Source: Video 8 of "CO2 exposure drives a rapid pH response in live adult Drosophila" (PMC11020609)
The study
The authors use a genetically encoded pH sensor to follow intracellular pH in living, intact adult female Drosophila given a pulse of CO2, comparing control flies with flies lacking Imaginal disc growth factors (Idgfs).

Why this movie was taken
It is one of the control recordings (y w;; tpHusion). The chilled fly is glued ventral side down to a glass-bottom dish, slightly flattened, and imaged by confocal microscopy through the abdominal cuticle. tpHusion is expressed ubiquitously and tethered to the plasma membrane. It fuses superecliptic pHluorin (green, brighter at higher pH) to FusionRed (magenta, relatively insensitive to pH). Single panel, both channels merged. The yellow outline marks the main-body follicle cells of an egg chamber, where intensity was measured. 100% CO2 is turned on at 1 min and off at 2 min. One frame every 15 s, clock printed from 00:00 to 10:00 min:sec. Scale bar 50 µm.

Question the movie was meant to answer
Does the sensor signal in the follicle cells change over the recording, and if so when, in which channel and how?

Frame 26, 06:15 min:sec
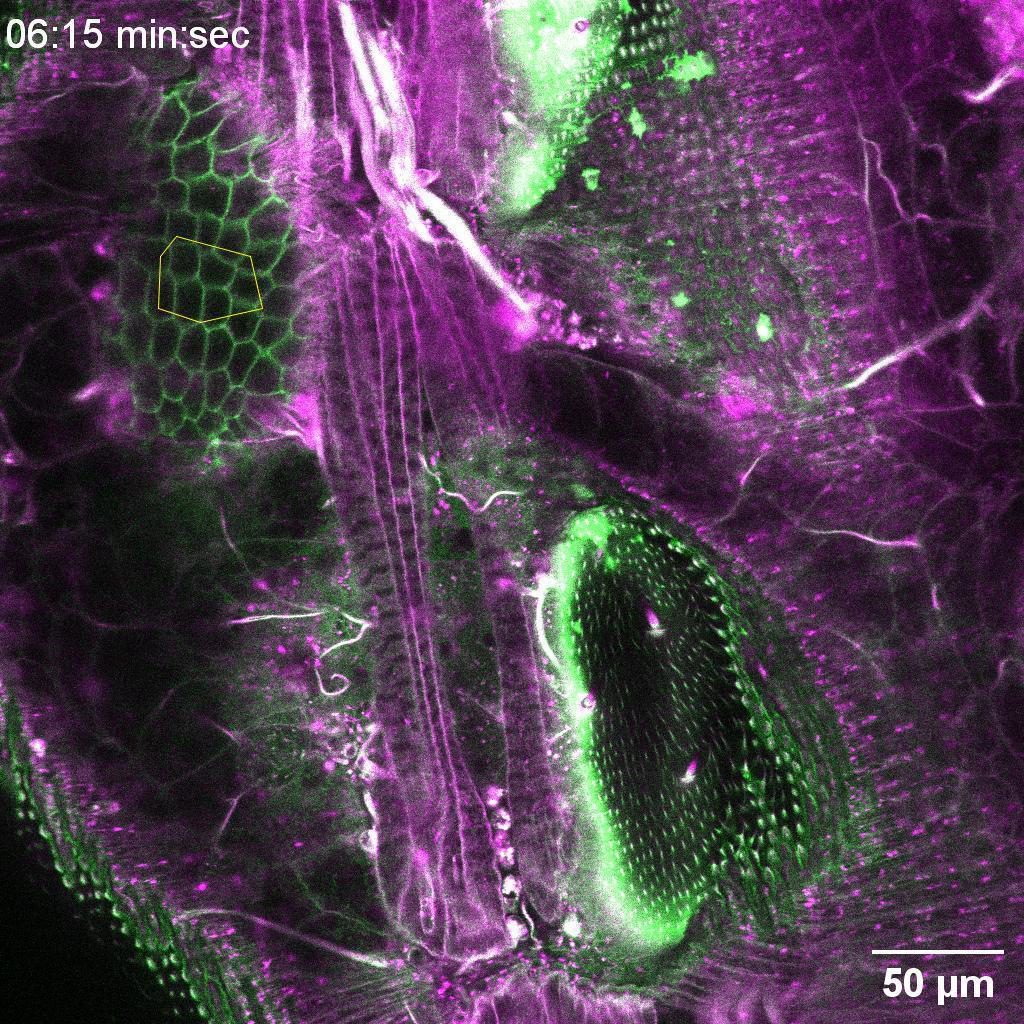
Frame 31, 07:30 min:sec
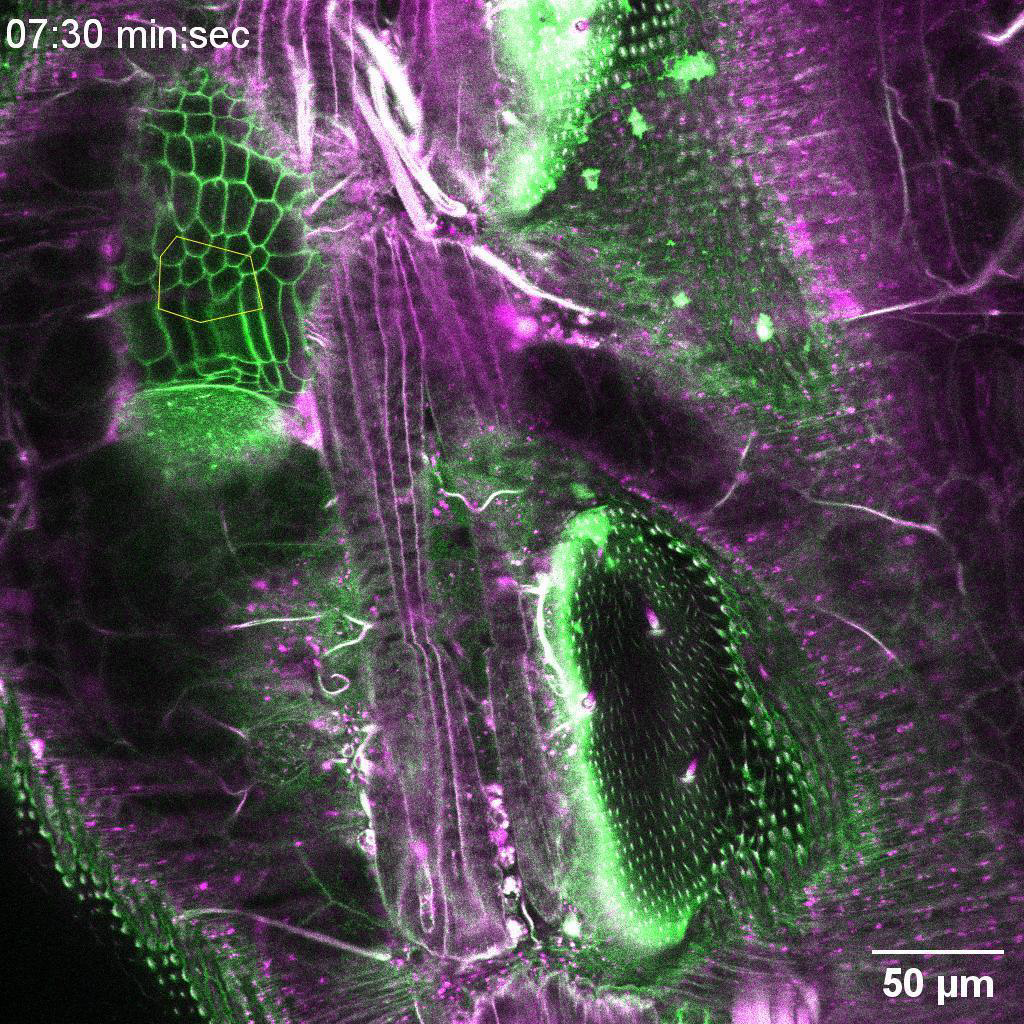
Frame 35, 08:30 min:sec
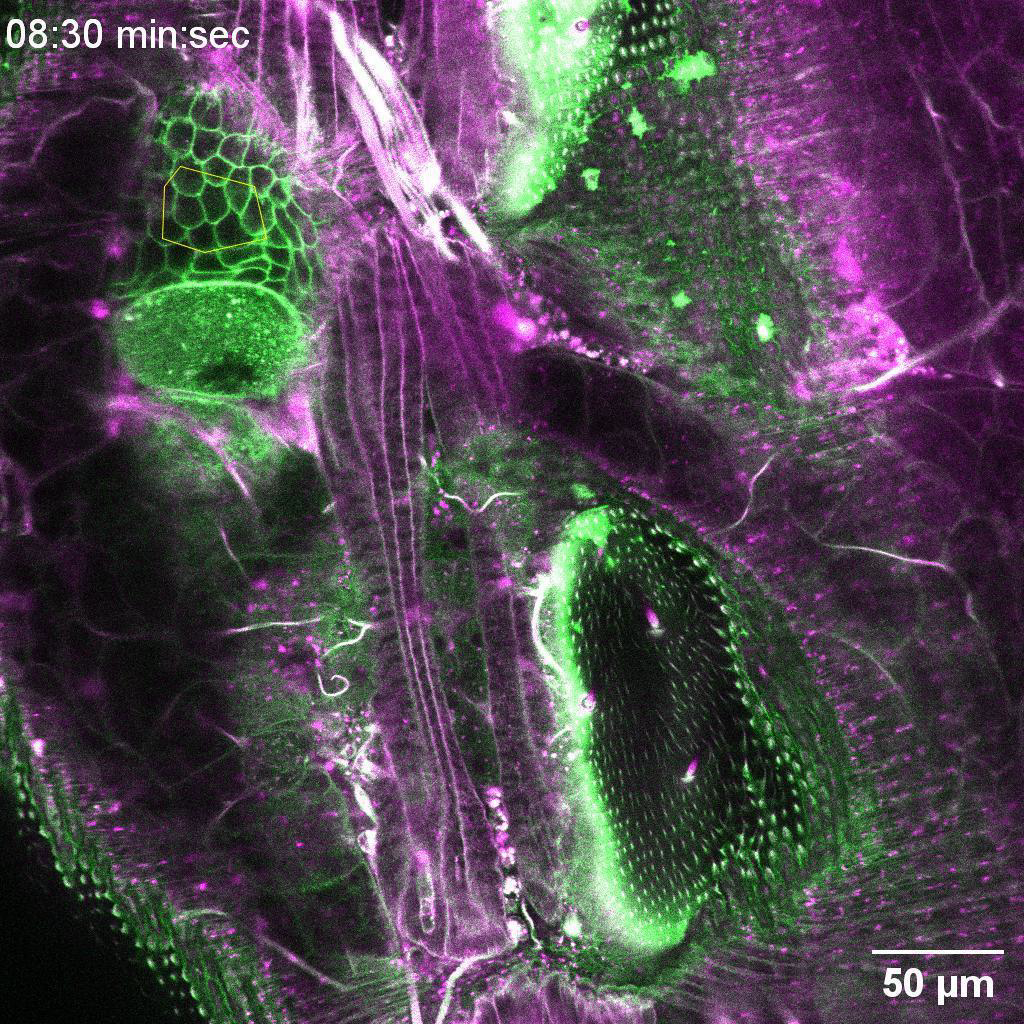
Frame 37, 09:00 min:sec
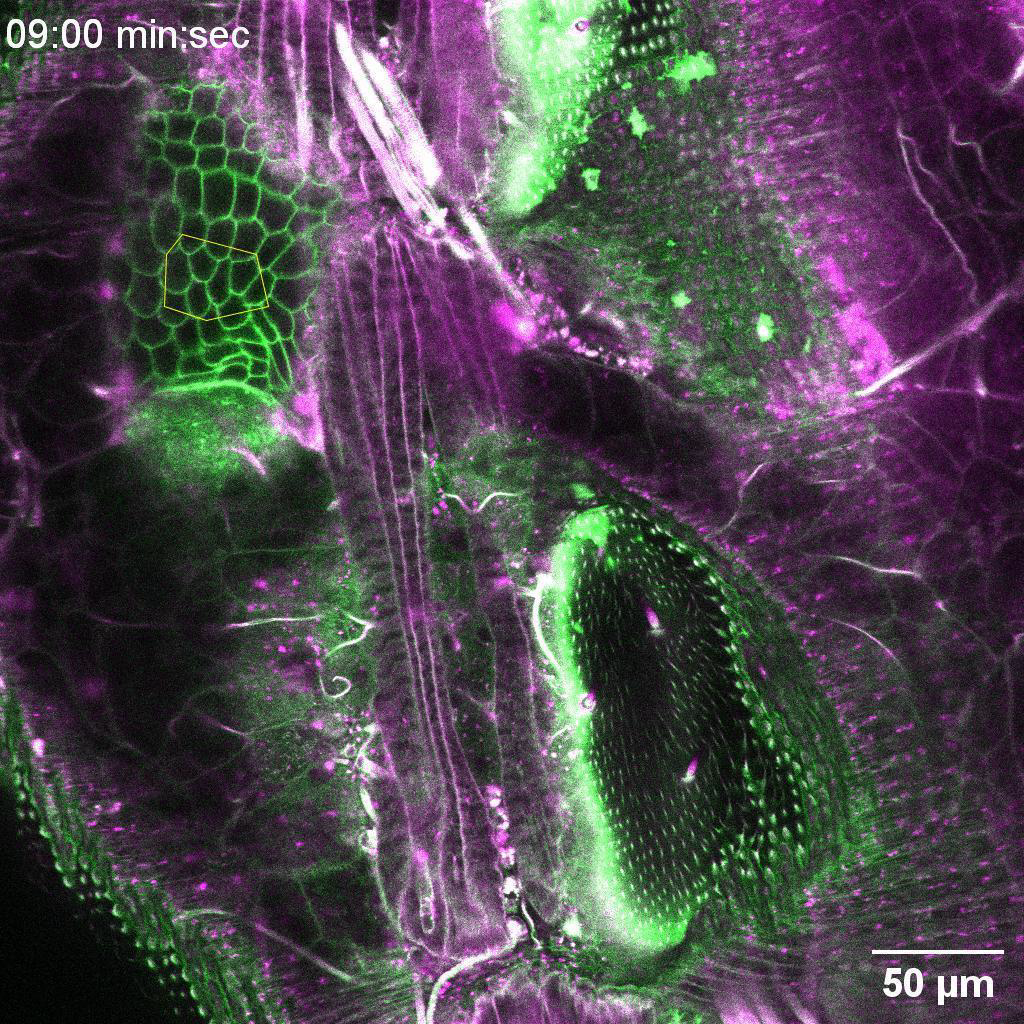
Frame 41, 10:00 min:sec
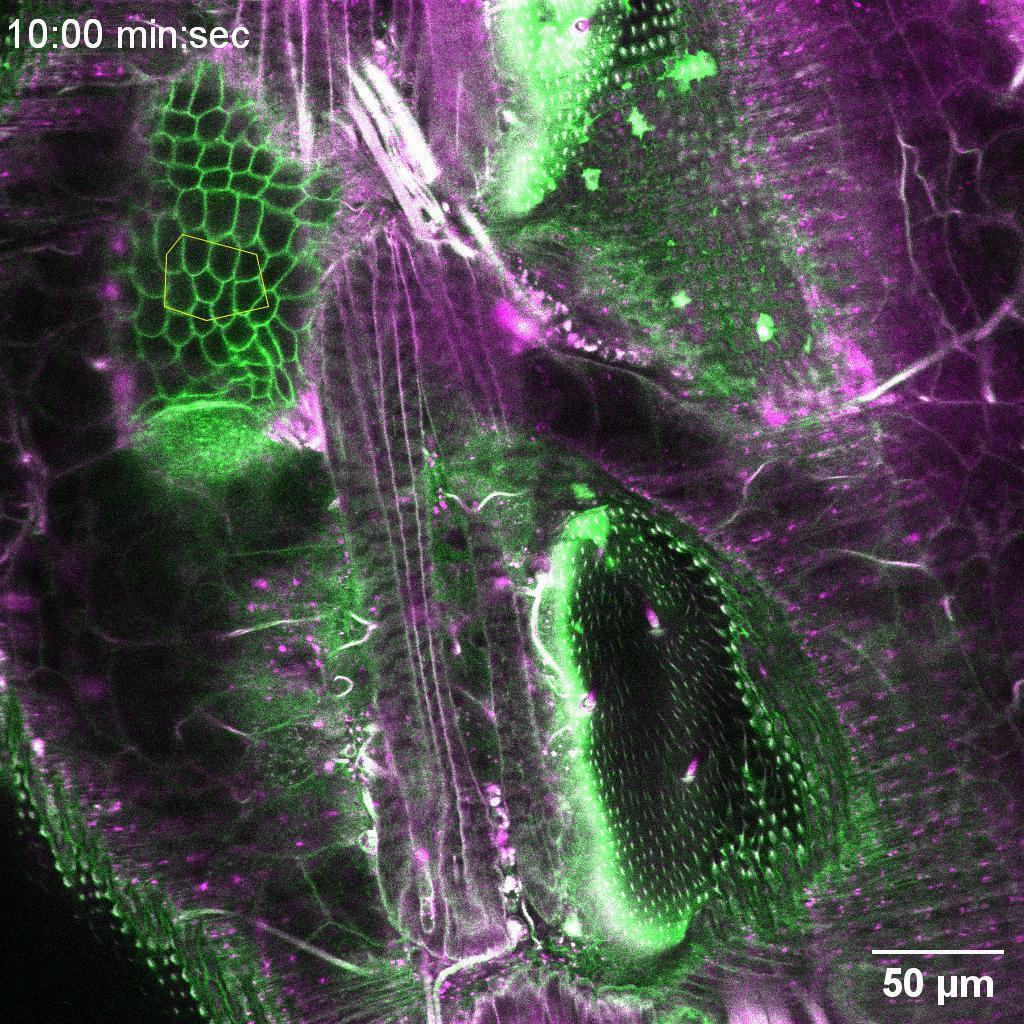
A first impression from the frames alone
The long strips and flattened rows of follicle cells may be scan-time records of fast egg-chamber movement, not true cell strain. Seen: the strips run along the chamber's long axis, their walls bend in parallel and partly in step with each other (07:00, 09:15), and they are gone one frame later. The midline tracheae distort in the same frames as the 09:15 and 09:45 strips, and the long muscle fibres break sideways at one level (04:45, 07:30), as expected if the image is built line by line roughly across the chamber axis. Established: tissue moving with the slow scan is drawn out, and tissue moving against it is compressed. Inference: sliding of a nearly rigid sheet could produce both patterns, which weakens the earlier 'elastic epithelium' reading. It also means each frame carries sub-15-s information on contraction speed and direction. Strips are absent from 01:15 to 03:15, which would make the CO2 quiet period true within frames too. The crowded rows beside the dome persist over many frames and probably need a different cause.

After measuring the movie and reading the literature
Stretched egg-chamber cells are probably slow-scan motion artefacts
In four single frames of one movie, long and flattened cells on a fly egg chamber are probably drawn by a slow line-by-line scan while the ovary jerks; a second movie with a tilted chamber supports this, but scan direction was never checked in metadata.

The tests that would settle this, rotating the scan axis or reading the line time, could not be run: no metadata came with the movie. In S8 the chamber also lies almost along the presumed slow axis, so S8 alone cannot tell scan distortion from real strain. What follows is a probable explanation, not a proof.

An egg chamber in a living fly is tugged by muscle around it. In four of four named frames its follicle cells appear as long parallel strips above flattened rows, and look normal 15 s later. A scanning confocal writes rows one after another, so tissue moving with the scan is drawn out and tissue moving against it is squeezed. Such a frame should contain rows that repeat the same tissue. It does: all eight comparisons of the four strip frames with their neighbours show such a plateau, against both neighbours in 4 of 4 strip frames, 0 of 7 CO2-quiet frames and 8 of 18 other late frames. The alignment score itself does not set strip frames apart. The two halves of the sheet agree in five of six strip pairs (r 0.69-1.00), and disagree in one (0.29).

The separating evidence comes from S5, whose chamber is oblique. There the bands follow image rows in 18 of 30 active frames and the chamber axis in 3; no quiet frame of 11 follows the rows. Simulated jerks under a raster gave the row direction 12 of 12 times, simulated contractions gave roughly the chamber direction 11 of 12 times. One horizontal band visibly crosses the chamber in S5 frame 4.

Other movies do not all help. S1 favours rows, but its quiet frames do too once the reference is changed; S9 splits 9 to 12; S2 shows nothing. Between 04:15 and 06:15 S5 itself departs from the row direction. So real deformation may be added, and the persistent crowding beside the dome needs another cause.

Parts of the first account are weaker. Tracheae share the displacement in three of five pairs, fine in-step jitter was not found, and fibres kink clearly at 04:45 but not at 07:30. The quiet period is clear in S5, partial in S9, weak in S8 by one measure and absent in S1; dim frames confound it.

The paper reports dramatic peristaltic movement and scans lasting seconds, but no shape distortion was found in its text, figures or two supplements. The mechanism is well known from retinal imaging. The practical point is modest: follicle-cell strain should not be measured from these frames.

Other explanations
1. Real, brief axial strain of the sheet as sole cause of the S8 strips: about 6%. For: bands cross the chamber axis in S8; no S8 test excludes it. Against: S5 bands follow rows, not the axis (18 versus 3 of 30). 
2. Real deformation in addition to scan distortion: about 35%, not excluded. For: halves disagree in 30->29 (r 0.29); S5 f18-26 peak off the row direction; 12 of 30 S9 frames fit the chamber axis; crowded rows beside the dome persist f31-41. Against: the last may be focus or curvature. 
3. Focus change on a curved sheet: contributes to the dome and f20; does not predict row plateaus. About 5% as main cause of the strips. 
4. Compression, splicing or channel offset: about 2%. Channels coincide, best vertical offset 0 px in 6 of 6 distorted frames.

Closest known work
Nearest: PMC5378343 (opened, passages): in raster scanning each pixel is acquired at a different time, so motion distorts single frames; strips along the fast axis are registered to correct it. Same mechanism and approach; retina. Left as new: only the instance in fly egg chambers. 
PMC3543396 (opened, passages): motion-distorted two-photon frames in live mice, including peristaltic gut, are detected and discarded. Other tissue. 
PMC1526757 (opened, passages): peritoneal sheath 5.7 +/- 1.6 and isolated ovarioles 2.9 +/- 1.0 contractions per min. Gives a source of motion; ordinary video, no raster artefact. 
PMC6201912 (abstract only): intraframe warp and strip-based correction; retina. 
PMC11020609 (source, passages): movement and scan duration, not the distortion.

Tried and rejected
Fine row jitter shared by sheet and tracheae: none, no positive control. Mirror/retrace scores: frame 5 not unique. Row-path fits in S5 column strips: inconsistent between strips, too noisy to count for either side. Row-path score as a detector, and the top-bottom null: neither discriminates. Row-path fits 10->11 and 8->12 in dim frames gave apparent slopes to 2.3-3.3 with low scores 0.79 and 0.70, so low signal creates false distortion. Band amplitude against the all-frame median: confounded; S1 and S9 green were higher in quiet frames. Band-direction test in S1, S9, S2: mixed or negative. Pixel-noise correlation for the fast axis: uninformative.

